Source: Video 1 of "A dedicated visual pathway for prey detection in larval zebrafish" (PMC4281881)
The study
The authors show small moving visual stimuli to partly restrained zebrafish larvae, film the tail at high speed, sort swim bouts with a trained classifier, and study the visual areas of the brain that may be involved.

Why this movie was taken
It is an example trial of the behavioural assay. A larva (behavioural experiments used wild-type TL fish at 8 days post fertilization) is embedded in agarose, with the agarose cut away so that the tail behind the swim bladder is free. A small OLED screen 1 cm from the larva, in front of it, shows a white dot on black, 3° of the visual field, moving horizontally at 90°/s; the methods say from left to right. Infrared light from below; no fluorescent marker. Layout: larva from above in the lower part, head up; the black upper part probably represents the stimulus screen (not labelled). Methods give 300 frames/s for recording; the movie's own time step, playback speed and scale are not stated.

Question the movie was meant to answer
Does the larva move while the dot is shown, and if so, when and with what kind of tail movement?

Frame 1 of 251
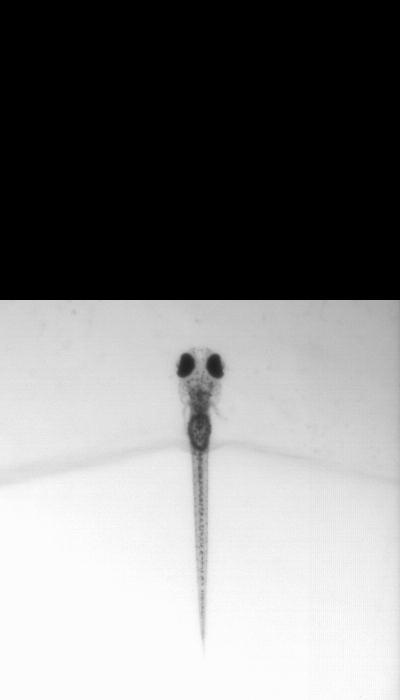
The larva is at rest, ready for a test of whether a small moving spot can make it swim. Its retinal ganglion cells send axons across the midline, mainly to the opposite optic tectum and to smaller pretectal and thalamic targets. In other zebrafish work, these areas drive reticulospinal neurons in the hindbrain, which recruit spinal circuits that contract the trunk muscle on alternating sides. A small moving dot resembles prey such as a paramecium, and free larvae often answer prey with eye convergence and a one-sided, tail-tip-biased J-turn or a gentle forward bout. Escapes and routine turns use other bending patterns, so the shape and timing of the tail bend are the readout here.

Agarose holds the head and trunk, while the tail behind the swim bladder is free beyond the cut gel edge, so motor commands bend the tail without carrying the fish away. Melanin in the eyes and in the melanophores along the tail gives much of the contrast.

No dot is visible on the presumed screen. The tail lies almost straight in line with the body to its tip, with no bend to either side, so there is no sign of a bout under way. The eyes are not obviously strongly converged, making this a useful baseline.

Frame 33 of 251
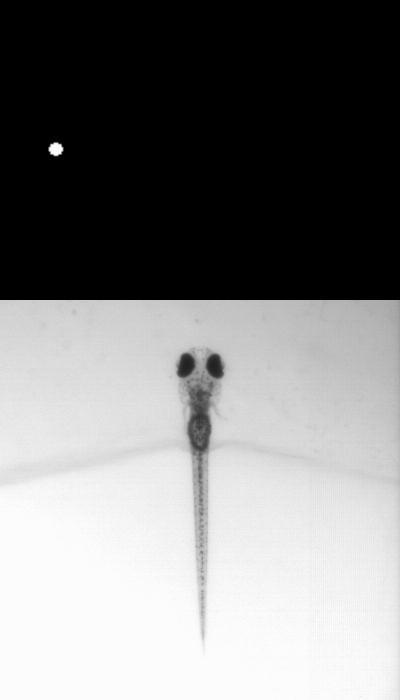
The larva now has a prey-sized target in view but has not turned it into movement. The dot enters at the edge of the screen on the larva's left and moves steadily toward its midline, which confirms that the black area represents the stimulus. If this view is not mirrored, the image falls mainly on the left retina, so its ganglion cells are probably signalling to the right tectum and pretectum, with the active site shifting across the tectal map as the dot advances.

The tail stays straight to its tip and the eyes keep their baseline angle, so neither a bout nor convergence has begun. The dot's path fits a 90°/s sweep across a flat screen about 60° wide, recorded at 300 frames/s, so about 90 ms have passed since it appeared and it is still about 22° left of the midline. Phototransduction and retinal processing take up much of that time, and in other work prey responses often take longer. The stillness could therefore mean that visual evidence is still accumulating, that the dot is still too peripheral, or that the larva is ignoring it.

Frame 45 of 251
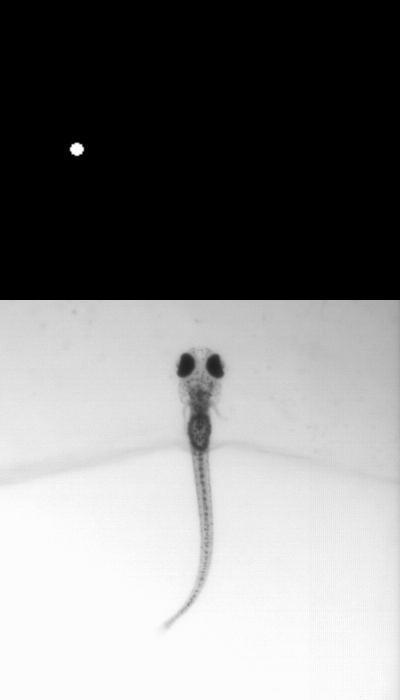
The larva has started a swim bout, with its first strong bend toward the side where the dot is. Left trunk muscle is probably shortening while commissural inhibition quiets the right side, driven by hindbrain reticulospinal neurons. The tail stays straight briefly; then its middle and rear curve left, the tip trailing to the right at first, probably from water drag, before whipping round.

Curvature is concentrated in the rear half, while the front of the free tail leans about 5° right, perhaps as recoil or early opposite-side contraction. This caudal bias resembles a J-turn more than a C-start, which bends most of the body at once, but one half-beat cannot settle the bout type.

The first movement comes about 0.10 s after the dot appeared, with the dot about 21° left of the midline, and the bend grows in under 30 ms. That timing and direction fit a visual response, though a spontaneous bout remains possible. The right eye, on the side away from the dot, begins to rotate noseward together with the tail and has turned about 3°, while the left eye has not moved. This looks like the start of eye convergence, which in tethered larvae usually accompanies the one-sided tail movement that opens a hunt (PMC6783268).

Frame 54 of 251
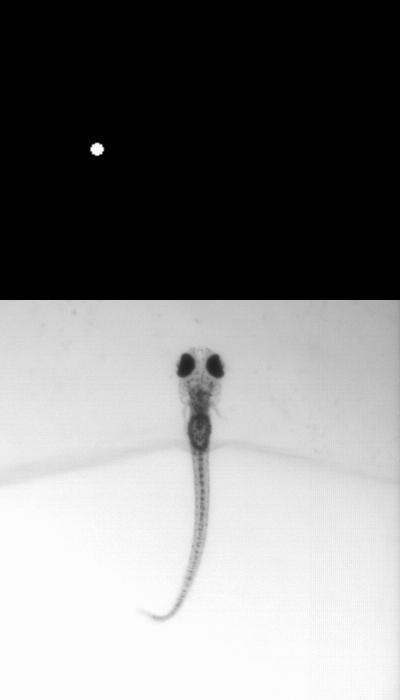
The larva drives its left bend out toward the tail tip, then lets the hook begin to open, without yet beating to the right. The tip whips round until it points partly back toward the head, reaching its peak about 17 ms into the interval, then opens by roughly 25°. Meanwhile the sharpest curvature moves into the last part of the tail, as the front loses its rightward lean and the middle swings left.

This head-to-tail shift fits a wave of left-side motor neuron and muscle activity, delayed from segment to segment, with water drag and body elasticity helping shape the thin tip. The hook's opening may mean that its left muscle is relaxing or that right muscle is starting to contract; shape alone cannot separate these.

The tail-tip-biased hook strengthens the J-turn reading and weakens the escape reading, and the dot remains on the left, so the bend matches the target's side. The right eye has now turned noseward by about 5° and the left by only about 1°. In free larvae, the first prey-directed swim likewise converges mainly the eye opposite the prey (PMC3650304), so a hunting response is now the likelier reading.

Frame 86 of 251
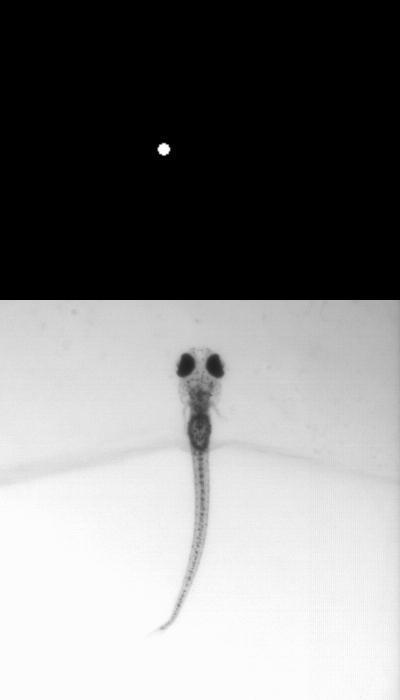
The larva keeps its bout on the left, renewing the bend and then letting it fade, with no swing to the right of the body axis. The hook opens as the rear half bends further left, then re-forms at the tip almost as strongly as before; a much shallower hook follows before the tip relaxes backward. The front of the free tail stays nearly straight.

Left motor neurons are therefore probably firing in repeated, weakening bursts. Right-side muscle may contract weakly between them, or elastic recoil may open the hook. The hooks recur about every 40 ms, roughly 25 Hz, before the rhythm dies into a slow relaxation over the rest of this 0.1 s.

Repeated same-side bends of the caudal tail are typical of J-turns (PMC3640207), so this supports an orienting movement over an escape or symmetrical forward swim. The dot is still about 6° left of the midline, matching the bend. The right eye holds its noseward turn of about 5°, while the left adds a little, to about 2°, so convergence is kept between beats. The residual leftward curve means the tail has not yet returned to rest.

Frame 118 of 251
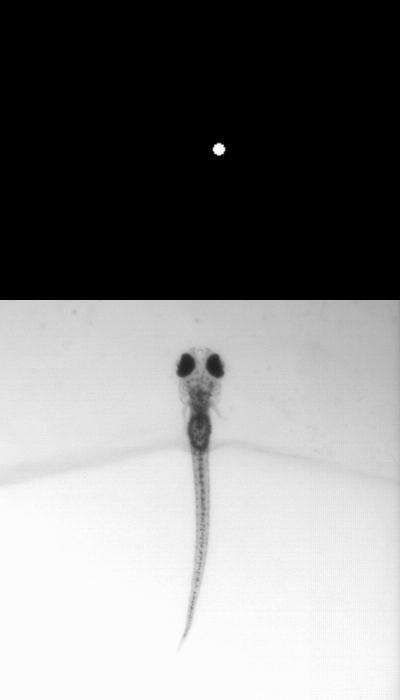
The larva's left-sided phase is winding down, with weaker bends that still stay left of the body axis. The rear tail swings back toward the midline while its tip straightens, then the tip hooks left again in a smaller excursion, eases back, and comes almost to rest with a slight leftward curve. Left motor neurons are thus probably still bursting, but recruiting less muscle. The brief backward kinks of the tip could come from water drag, elastic recoil or weak right-side contraction.

All this takes about 0.1 s, and the small hooks are roughly 45 ms apart, so the rhythm is much as before and it is mainly the amplitude that falls. The left-sided phase has lasted about 0.27 s, similar to single swims of partly restrained larvae (PMC3650304).

The dot has meanwhile crossed the midline to the larva's right, yet the tail has not switched sides. The crossing was only about 40 ms ago, less than the roughly 0.1 s the larva took to start moving, so visual delay alone can explain the mismatch. The persistent one-sidedness still favours a J-turn, and the eyes stay converged by about 8° in total.

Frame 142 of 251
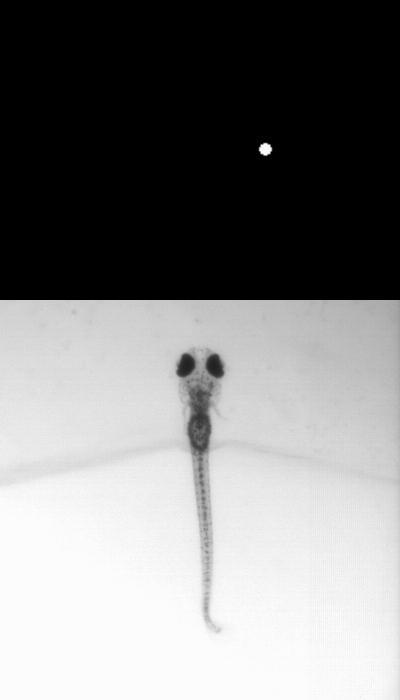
The larva has reversed its steering and now makes tail-tip bends toward the right, the side the dot has moved to. After the tail lies almost still for 10–15 ms in its leftward curve, the last part flips right while the middle still lies left, giving an S-shape. The tip hooks right, straightens as the tail crosses the midline, then hooks right again before the hook shrinks. Right caudal muscle is probably now contracting in bursts, with commissural inhibition restraining the left.

The fading left phase was therefore not the end of swimming. The reversal begins about 60 ms after the dot crosses the midline, and the hooks recur after about 33 ms. That lag is shorter than the roughly 0.1 s before the first movement, so the larva may have anticipated the crossing, responded to the dot as it neared the midline, or released a pre-programmed counter-bend.

The left eye, now on the side away from the dot, meanwhile turns a further 2° noseward while the right holds. In hunting larvae the second swim likewise completes convergence by adding the other eye (PMC3650304). With the near-pause, this favours a second bout over a side switch within one bout.

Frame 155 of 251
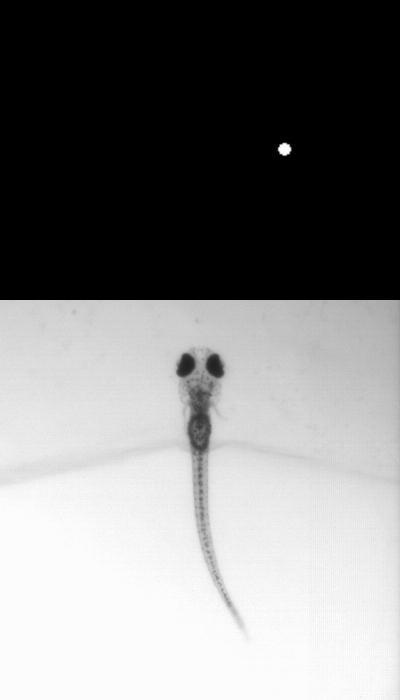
The larva is strengthening its rightward steering, with repeated waves of bending that all stay on the dot's side. The middle and rear tail swing right while the tip trails; curvature then gathers into a strong tip hook as the front straightens. The hook shrinks toward the tip while the front leans right again, and a second, broader bend follows without any real swing to the left of the body axis.

Right motor neurons are probably firing in rhythmic bursts that pass from front to rear, with water drag delaying the thin tip. Left muscle may act weakly between bursts, or elastic recoil may open the bend. Because the bends grow rather than decay, passive rebound from the left-sided phase is now unlikely.

One cycle takes about 33 ms, or 30 Hz, faster than the left-sided rhythm and close to the 28 Hz average of prey-directed swims (PMC3650304). This supports a second orienting phase toward the dot's new side, though a pre-programmed counter-turn remains possible. The eyes are now about 11° more converged than at rest, the left eye having almost caught up with the right.

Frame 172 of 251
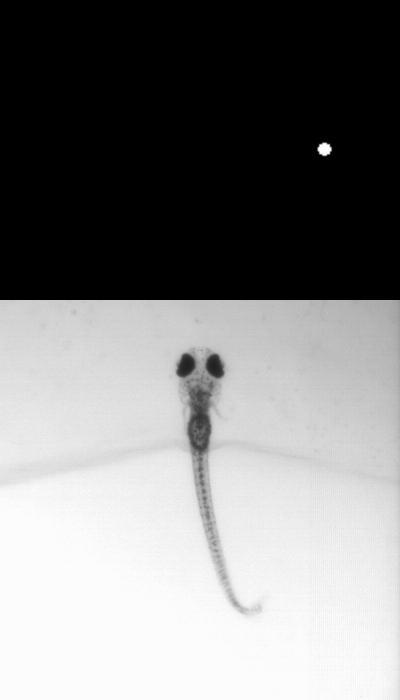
The larva sustains its rightward steering for two more cycles, and the bias deepens rather than fades. In each cycle the middle of the tail bends right with the tip trailing, the rear half curls into a hook, and the hook then shrinks to the tip. As it shrinks, the front of the tail leans right again, so each new wave seems to start near the trunk before the last has left the tip. The second bend is broader and leaves more of the tail displaced to the right.

Right motor neurons are probably still bursting in head-to-tail sequence, with right-biased descending drive recruiting more muscle. The front straightens between leans but hardly crosses left, through elastic recoil or weak left contraction.

A cycle still lasts about 33 ms, so the larva deepens its turn by bending further, not by beating faster. The dot is still on the right, about 20° from the midline, supporting target-directed orienting. The eyes remain converged by about 11°, as expected if the larva is still treating the dot as prey.

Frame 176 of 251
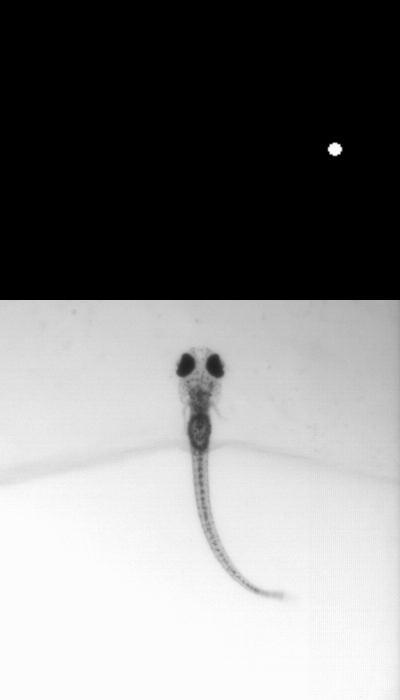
The larva launches another rightward bend, adding it before the last hook has fully left the tail tip. The old hook opens as the front and middle lean right. Curvature then builds through the middle and rear while the front swings back toward the body axis, until the end of the tail points almost straight out to the right.

Right motor neurons are probably starting a new front-to-rear burst, recruiting muscle over more segments. The opening of the old hook need not mean left-side contraction, because water drag on the thin tip as the middle swings right, plus elastic recoil, could do it.

This takes about 13 ms, so it is only the building phase of one cycle. The curve is broader than a pure tip hook, but the nearly straight front still argues against a C-start. The direction still matches the dot on the right, and both eyes hold their convergence.

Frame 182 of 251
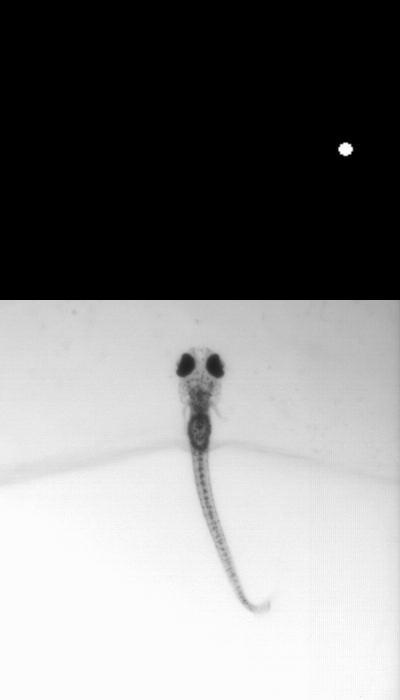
The larva completes this rightward bend by passing it into the tail tip, while the next cycle seems to start near the trunk. The end of the tail first curls from pointing sideways to partly headward. The hook then shortens into the last part of the tail as the rear half straightens and swings back toward the midline, without crossing it, and the front leans further right.

This sequence fits right-side muscle activity moving tailward, with the rear segments relaxing as front ones are recruited again. The straightening could be elastic recoil or a weak left-side contraction. Water drag on the fin probably helps keep the tip hooked as the tail behind it swings back.

This took about 20 ms; with the building phase of about 13 ms before it, the cycle adds up to the same 33 ms. The bias still matches the dot on the right, and the eyes stay converged.

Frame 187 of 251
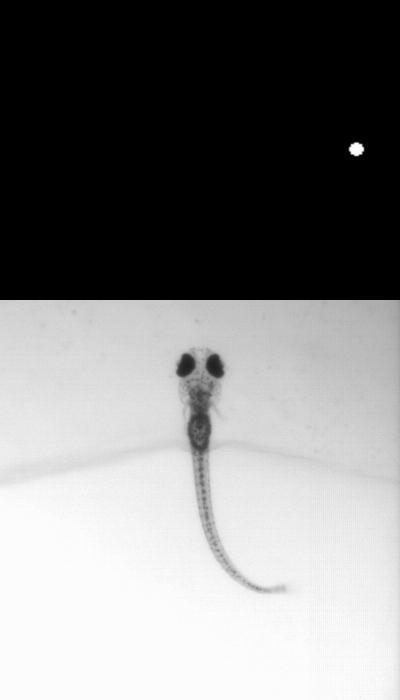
The larva launches another rightward bend, confirming that the lean near the trunk in my last note was the start of a new cycle. Curvature grows through the middle and rear of the tail while the old tip hook straightens, its tip trailing the faster-moving middle, probably through water drag. The front then swings back toward the body axis without crossing left, and the tip starts to turn headward again.

Right motor neurons are probably firing another front-to-rear burst, with left-side activity either too weak to pull the tail across the midline or absent. The tail is back near the phase it reached one bend ago, again after about 33 ms, so the rhythm is holding at about 30 Hz.

Such regular repetition suggests a spinal rhythm generator running under sustained right-biased drive. In other work, prey-directed swims are described as a beat near 30 Hz with a slower one-sided turning component added (PMC3650304). The dot is still moving away to the right, so the bias still matches its side, and the eyes stay converged.

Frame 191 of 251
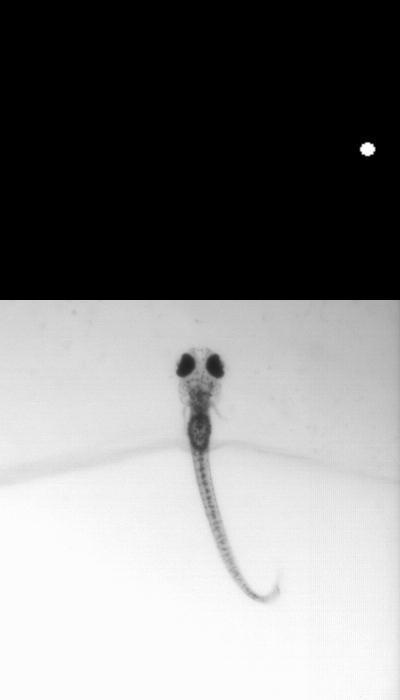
The larva passes this rightward bend into the tail tip while starting another bend near the trunk, so the rhythm continues. The end of the tail curls from pointing sideways to headward, and the sharp curvature then shrinks into the last part of the tail. The segments just ahead straighten as the front leans further right again, without any leftward crossing.

Right motor neurons are thus probably still firing front to rear, recruiting front muscle before the caudal bend has ended. The caudal fin fold has no trunk muscle of its own, so its thin, headward-pointing edge is probably bent by water drag as the tail ahead swings back.

This took about 13 ms and repeats the phase reached one bend earlier, supporting a cycle near 33 ms. The embedded larva cannot rotate to centre the target, so unchanged visual error may be prolonging the steering, though a self-sustaining motor programme would look the same. The dot is still moving away on the right, and the eyes stay about 12° more converged than at rest.

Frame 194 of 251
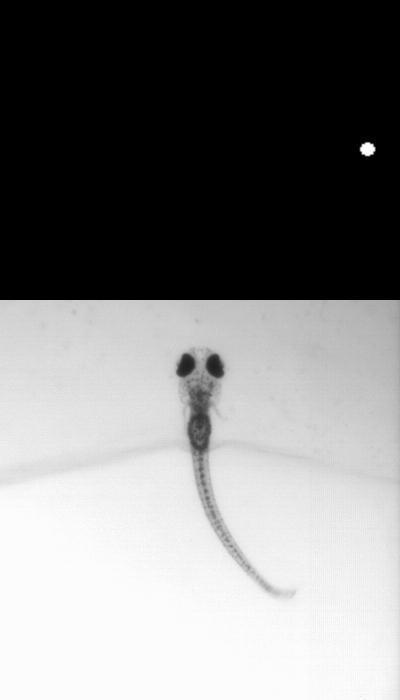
The larva follows through on the rightward bend it had begun near the trunk, carrying it into the middle of the tail. Curvature deepens there and the rear half swings further right, while the old tip hook opens from pointing headward to pointing mostly sideways. The front has already begun to come back toward the body axis, so the bend is travelling tailward rather than simply growing everywhere.

Right motor neurons in the middle segments are probably now at the height of their burst as the front ones fall silent. The tip's uncurling fits water drag on a thin fin pulled rightward, so it need not mean left-side contraction. This is another building phase in the same rhythm, with no leftward crossing and no sign yet of a weakening bout.

The dot stays on the right at one position, because this interval of about 10 ms is shorter than one step of the stimulus screen. The larva therefore gets no new target position here and the beat runs on regardless. The eyes stay converged.

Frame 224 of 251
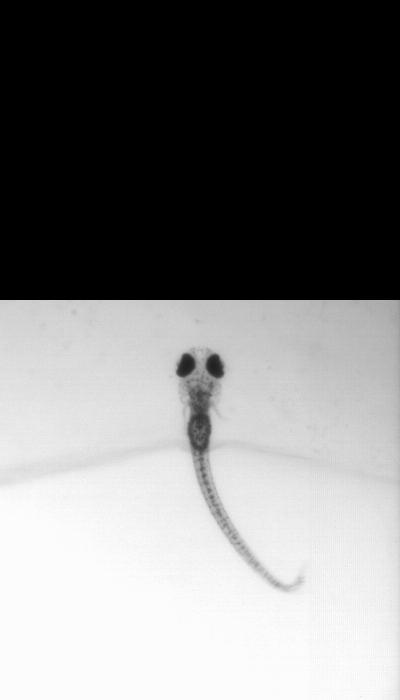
The larva keeps steering right for about three more cycles and carries on after the dot has left the screen. Each time, the rear tail curls into a headward hook, then straightens obliquely as the front leans right again, never crossing left. Right motor neurons are thus probably still bursting front to rear, with left-side activity too weak to reverse the bend.

The dot moves on rightward until it leaves the screen, about 30° from the midline. The first hooks follow at the earlier 33 ms, but the last two come about 37 ms apart, a mild slowing from 30 to about 27 Hz, while the tail's displacement has not declined.

Swimming outlasts the dot by about 43 ms, so the dot need not be present for every beat. Because the larva took about 0.1 s to start moving after the dot appeared, this could still be drive from the last visible position; a self-sustaining spinal or hindbrain programme is also possible. The eyes stay about 12° more converged than at rest, so the hunting posture has not been released.

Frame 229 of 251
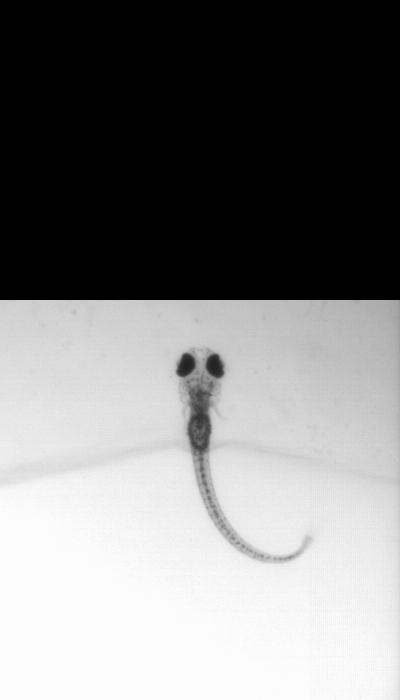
The larva is powering another rightward bend with no dot on the screen, and it is the deepest so far. The bend first builds through the middle and rear of the tail as the old tip hook opens and trails. The middle then nearly stops while the tip curls headward again, and the front swings back closer to the body axis without crossing left. The rear half now points about 74° to the right, against about 55–60° in the preceding beats.

Right motor neurons in the middle and rear segments are therefore probably near the end of a strong burst. The late tip curl fits caudal muscle acting after more forward segments, with drag delaying the thin fin.

This takes about 17 ms, so it is the building phase of one cycle and cannot test the mild slowing. Swimming now outlasts the dot by about 60 ms. That is within the roughly 0.1 s lag seen at the start, so delayed visual drive and a self-sustaining motor programme both remain possible. The eyes stay converged.

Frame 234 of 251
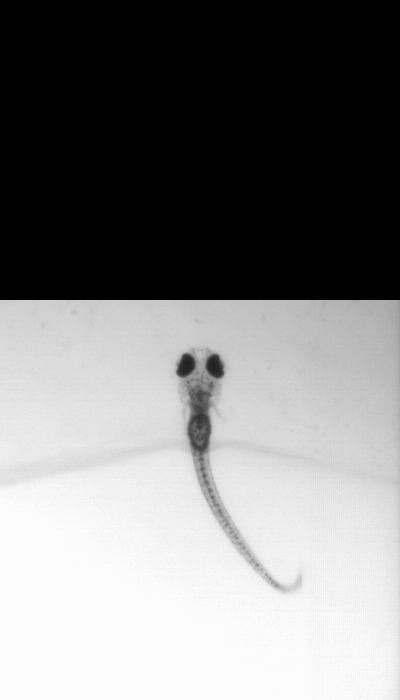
The larva hands this rightward bend on to the tail tip, and the swim rhythm keeps going without the dot. The middle and rear of the tail hardly move at first while the tip curls headward. The rear half then swings back toward the midline ever faster, and the hook shrinks into the last part of the tail. The fin edge stays bent headward, as expected if water drag holds it back.

Right muscle in the middle and rear is therefore probably relaxing, with elastic recoil or weak left-side contraction straightening the tail without carrying it across the midline. The front leans about 5° further right, suggesting a new right-side burst near the trunk.

This took about 17 ms, and swimming now outlasts the dot by about 77 ms. That is still shorter than the roughly 0.1 s lag from dot to first movement, so delayed drive is still possible. The eyes stay converged.

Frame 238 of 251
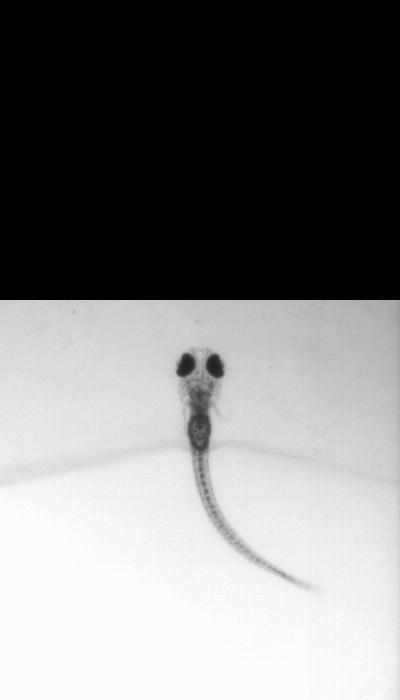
The larva fires another rightward beat, confirming that the lean near the trunk in my last note was its start. The old tip hook first shrinks while the tail ahead of it straightens obliquely. Curvature then builds in the middle of the tail as the front swings back toward the body axis without crossing left, and the rear sweeps further right, fastest at the end. The tip unrolls and trails behind, pointing obliquely backward.

Right motor neurons in the middle segments are therefore probably bursting as the front muscle relaxes. Water drag on the thin fin can explain the unrolling without left-side contraction. The middle bends almost as far as in the beat before, so right-side recruitment there is not yet fading.

This took about 13 ms, and swimming now outlasts the dot by about 90 ms. The beat itself began within 80 ms of the dot's disappearance, inside the lag seen at the start, so it does not separate delayed visual drive from a self-sustaining programme. The eyes stay converged.

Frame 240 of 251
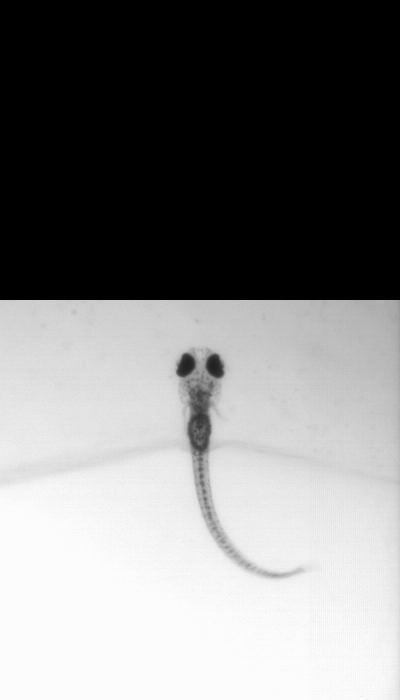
The larva carries its latest rightward beat into the end of the tail, so this beat after the dot has gone is running its full head-to-tail course. The front and front-middle swing back toward the body axis without crossing left, while curvature builds in the rear. The tip, which had been trailing obliquely backward, sweeps through sideways to point slightly headward.

Right motor neurons in the caudal segments are therefore probably now bursting as those farther forward fall silent. Elastic recoil or weak left-side contraction could return the front. The thin fin edge still lags behind the curling muscle, as water drag would predict.

This took only about 7 ms. The rear half reaches about 59°, short of the 74° of the beat before, a first hint that caudal recruitment is falling. Swimming now outlasts the dot by about 97 ms, about the time the larva took to respond when the dot appeared, so a weakening now could reflect the loss of visual drive or an ordinary end to the bout. The eyes stay converged.

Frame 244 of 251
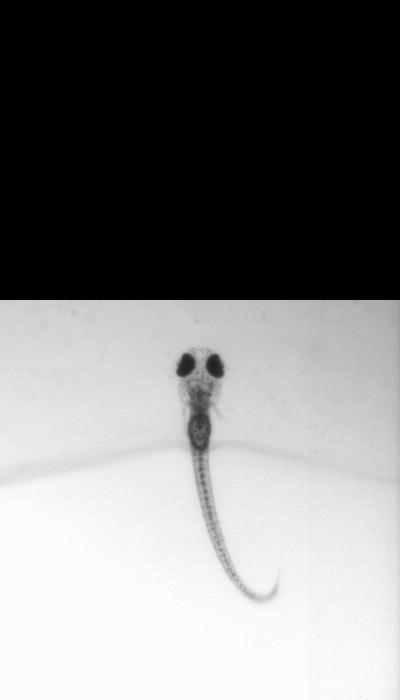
The larva finishes this rightward beat by passing it into the tail tip, so a full beat has now run its course after the dot disappeared. The middle and rear swing back toward the midline without crossing it, while the tip curls from nearly sideways to headward and the hook shortens into the last part of the tail. The tip's curl peaks lower than in the beat before, about 117° from its resting direction against about 146°.

Right muscle in the middle is therefore probably relaxing as the most caudal muscle finishes a weaker burst, with elastic recoil or weak left-side contraction straightening the tail. Water drag on the thin fin edge would deepen the hook as the tail ahead swings back. The front leans right only very slightly, so another burst near the trunk is possible but not yet shown.

This took about 13 ms, and swimming outlasts the dot by about 0.11 s, around the lag seen at the start. The beat is fading at about the time visual drive should run out, though a bout ending by its own timing would look the same. The eyes stay converged.

